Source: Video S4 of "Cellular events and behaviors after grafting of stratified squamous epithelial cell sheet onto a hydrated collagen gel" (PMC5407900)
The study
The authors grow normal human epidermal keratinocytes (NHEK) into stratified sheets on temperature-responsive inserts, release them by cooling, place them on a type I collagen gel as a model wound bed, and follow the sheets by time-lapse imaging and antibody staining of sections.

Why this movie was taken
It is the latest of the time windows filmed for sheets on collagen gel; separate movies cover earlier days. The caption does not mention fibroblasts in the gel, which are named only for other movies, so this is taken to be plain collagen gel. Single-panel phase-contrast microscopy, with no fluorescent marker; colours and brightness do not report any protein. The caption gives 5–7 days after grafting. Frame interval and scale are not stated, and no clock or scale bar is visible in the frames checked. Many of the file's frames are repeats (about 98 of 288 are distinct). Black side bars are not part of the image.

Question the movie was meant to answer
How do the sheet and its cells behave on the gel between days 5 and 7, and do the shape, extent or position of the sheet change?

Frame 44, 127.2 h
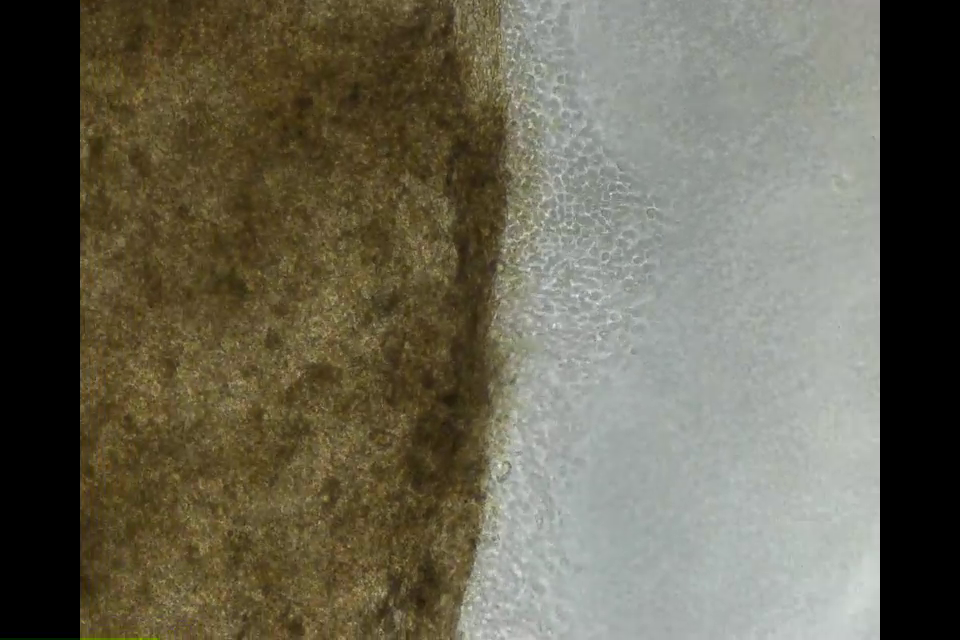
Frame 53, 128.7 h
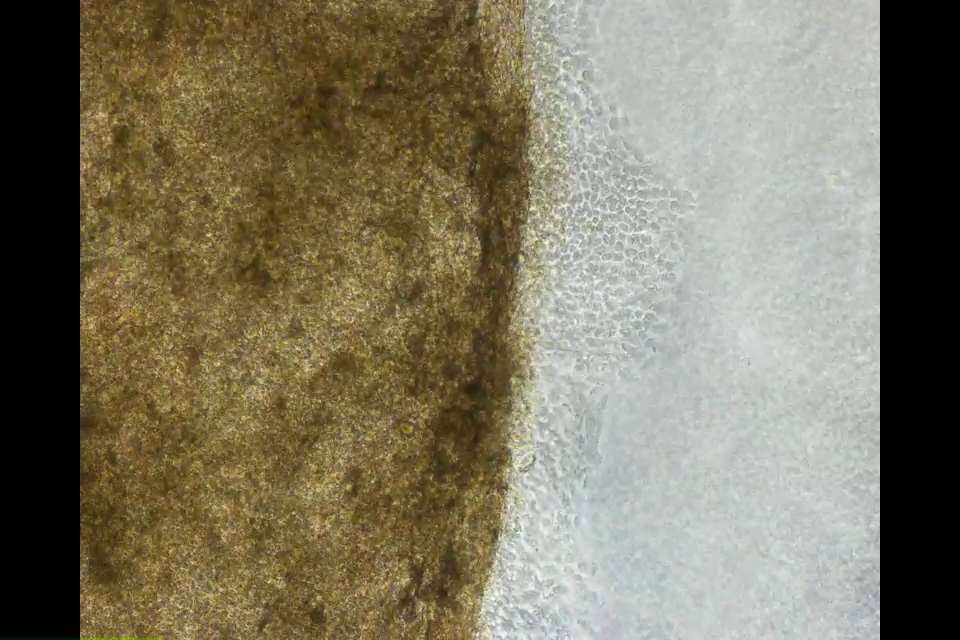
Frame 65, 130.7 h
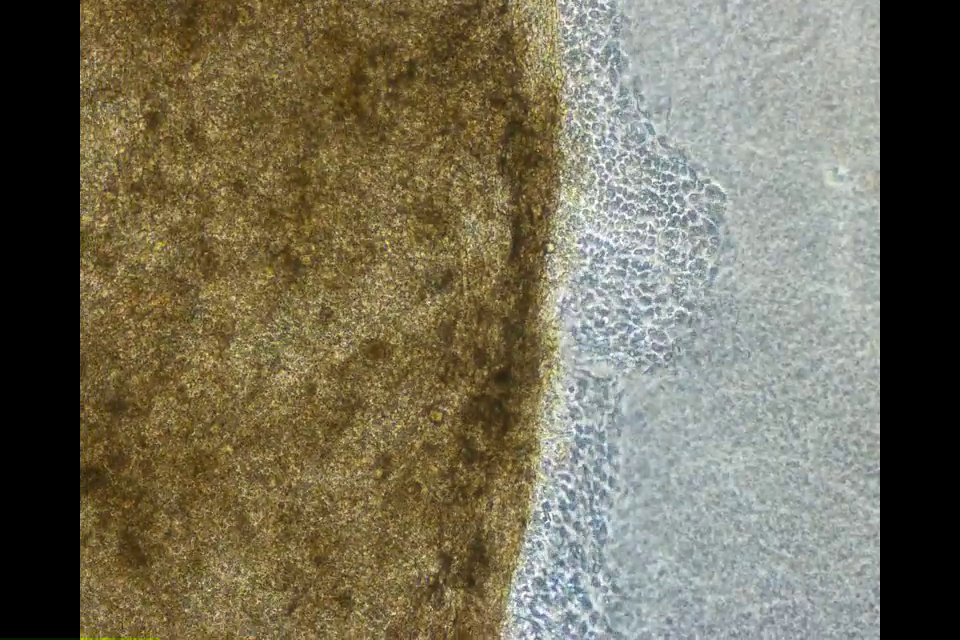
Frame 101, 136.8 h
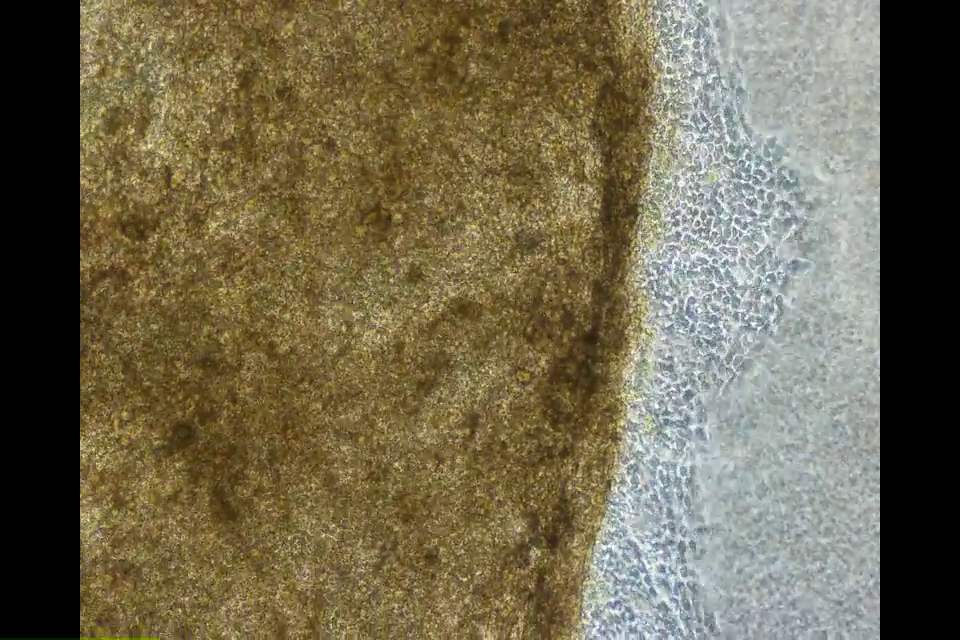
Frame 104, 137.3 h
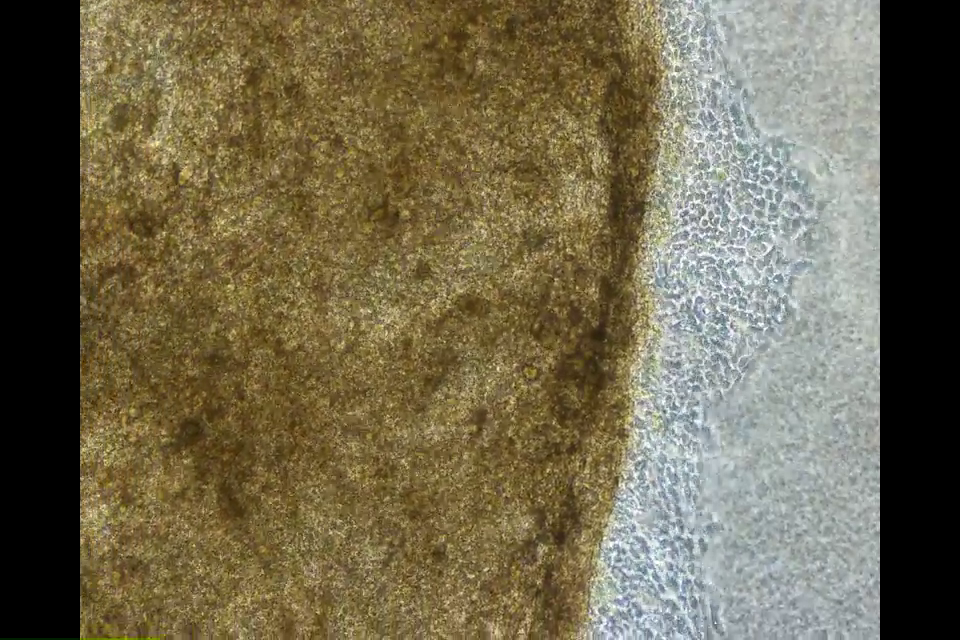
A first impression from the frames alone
The sheet acquires a lasting sideways drift that its apron does not share. Frames show nearly straight outward motion at first, then a growing slip along the margin from about 124 h. The dark body with a tail moves diagonally through the later field. The tongue and notch shift sideways no more than the gel does, so shear must be taken up between the apron and the thick sheet, and its location changes: inside the sheet, then near the rim by about 135 h, then back through the sheet from 141 h. Outward speed does not fall as the sideways part grows, so the total speed inside the sheet probably rises. Inference: apron cells grip collagen and hold their course, while thicker tissue is less anchored and joins a larger-scale tissue flow.

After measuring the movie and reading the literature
Thick skin-cell sheet slides sideways past its fringe
In one movie of a grafted skin-cell sheet, the thick sheet slid sideways past a broad tongue of its thin fringe while both advanced outward at about the same speed, but the lower part of the fringe was carried along with the sheet for about four hours.

A grafted sheet of human keratinocytes was filmed from day 5 to day 7 on collagen. A thin apron borders the thick brown sheet, with a broad tongue above and a narrow strip below. The first reader proposed that the sheet gains a sideways drift its apron does not share.

First, what is missing or against it. No marker separates the layers, no force or adhesion was measured, the rest of the graft is out of view, and the result comes from one field. It repeats in 0 of 2 testable movies: in S2 rim and apron drift together early and the apron moves more later, though those data are noisy; in S6 they move alike, from few windows. The lower apron does not hold its course: it moves opposite to the sheet in 7 of 7 picture pairs at frames 42-60, with it in 8 of 8 at frames 99-120, then falls behind. The early gradient inside the sheet is mostly rotation, not shear.

What is seen. From about 124-126 h the sheet moves along its margin at about 3-3.6 px per picture, of which about 1.2 px is gel drift. It outruns the tongue sideways in 42 of 42 pairs at frames 27-150, by 1.1-3.6 px, while both move outward at 7-8 px from about frame 45. The tongue keeps within 0.5 px of the gel at frames 21-78, then lags it for eight pairs. Kymographs agree: sheet texture climbs, apron texture is nearly flat. At frames 63-90 the change lies within a few tens of pixels of the rim; later it is spread through the apron. The internal gradient vanishes near frames 81-129 and returns as simple shear at 147-183.

The cause is untested. Two separately steered collectives joined at the rim is my preferred inference, at even odds. Upper layers sliding over a basal layer continuous with the apron is nearly as likely, and phase contrast cannot separate them. Weak anchoring of thick tissue gets no support from Fig. 5, where integrins beta4 and beta1 and type XVII collagen line the base at centre and edge.

The paper analyses direction for days 2-4 only, and already says that clusters, and upper and basal layers, move differently. Leading edge and stratified region have been measured separately elsewhere, for advance. What remains new is the place, size and timing of a sideways mismatch in one field.

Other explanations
1. Layer-over-layer slip (about 40%): upper layers ride over a basal layer continuous with the apron. For: CK1/filaggrin cap ends short of the edge in Fig. 5; authors say upper and basal layers showed different movements; two overlapping peaks at +25..40 px. Against: no second peak at apron velocity 100-200 px inside the sheet, but there is no positive control that basal cells are visible there, so this negative does not count; the double peak may be windows straddling a lateral boundary. Not excluded.
2. Passive dragging of the graft by fluid, gel tilt or folding out of view (about 5%): steady motion over tens of hours and matched outward speed argue against; rest of graft not seen.
3. Stage or gel drift as the whole cause (about 2%): drift is real but cannot give different speeds either side of the rim.
4. Tracking or compression artefact (about 3%): possible before frame 45; later two methods agree, though apron correlations are weak at long lag.

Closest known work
Nearest: PMC5407900 (source, opened) already states that upper and basal layers, and different clusters, move differently. What is left as new is only the location, size and timing of a sideways mismatch in one days 5-7 field.
PMC4556056 (passages read): stratified TE-10 cells with a simple-layer leading edge and a stratified region whose speeds are measured separately and respond differently to RhoA/ROCK knockdown. Same two-zone structure; it measures advance, not motion along the margin.
PMC6131553 (passages read): HaCaT collectives over several millimetres without an edge. Same large-scale flow; monolayer, no thick-sheet boundary.
PMC7723264 (abstract opening only): keratinocytes of all layers followed in mouse scratch wounds; sideways slip unknown.
PMC11285874 (abstract opening only): internal flows in spreading aggregates.

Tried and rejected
Gel drift as sole cause (subtracted; mismatch remains). Outline-only illusion (kymographs). Gel contaminating apron windows (dx>4 required; this filter also selects moving windows). Rigid rotation throughout (fits frames 45-81 fairly, not 147-183). Second velocity hidden in the sheet: none found, but no positive control. Repeat in S2 and S6: not found. cv2 missing. Seven literature searches returned many irrelevant hits, so absence in print is weak evidence.

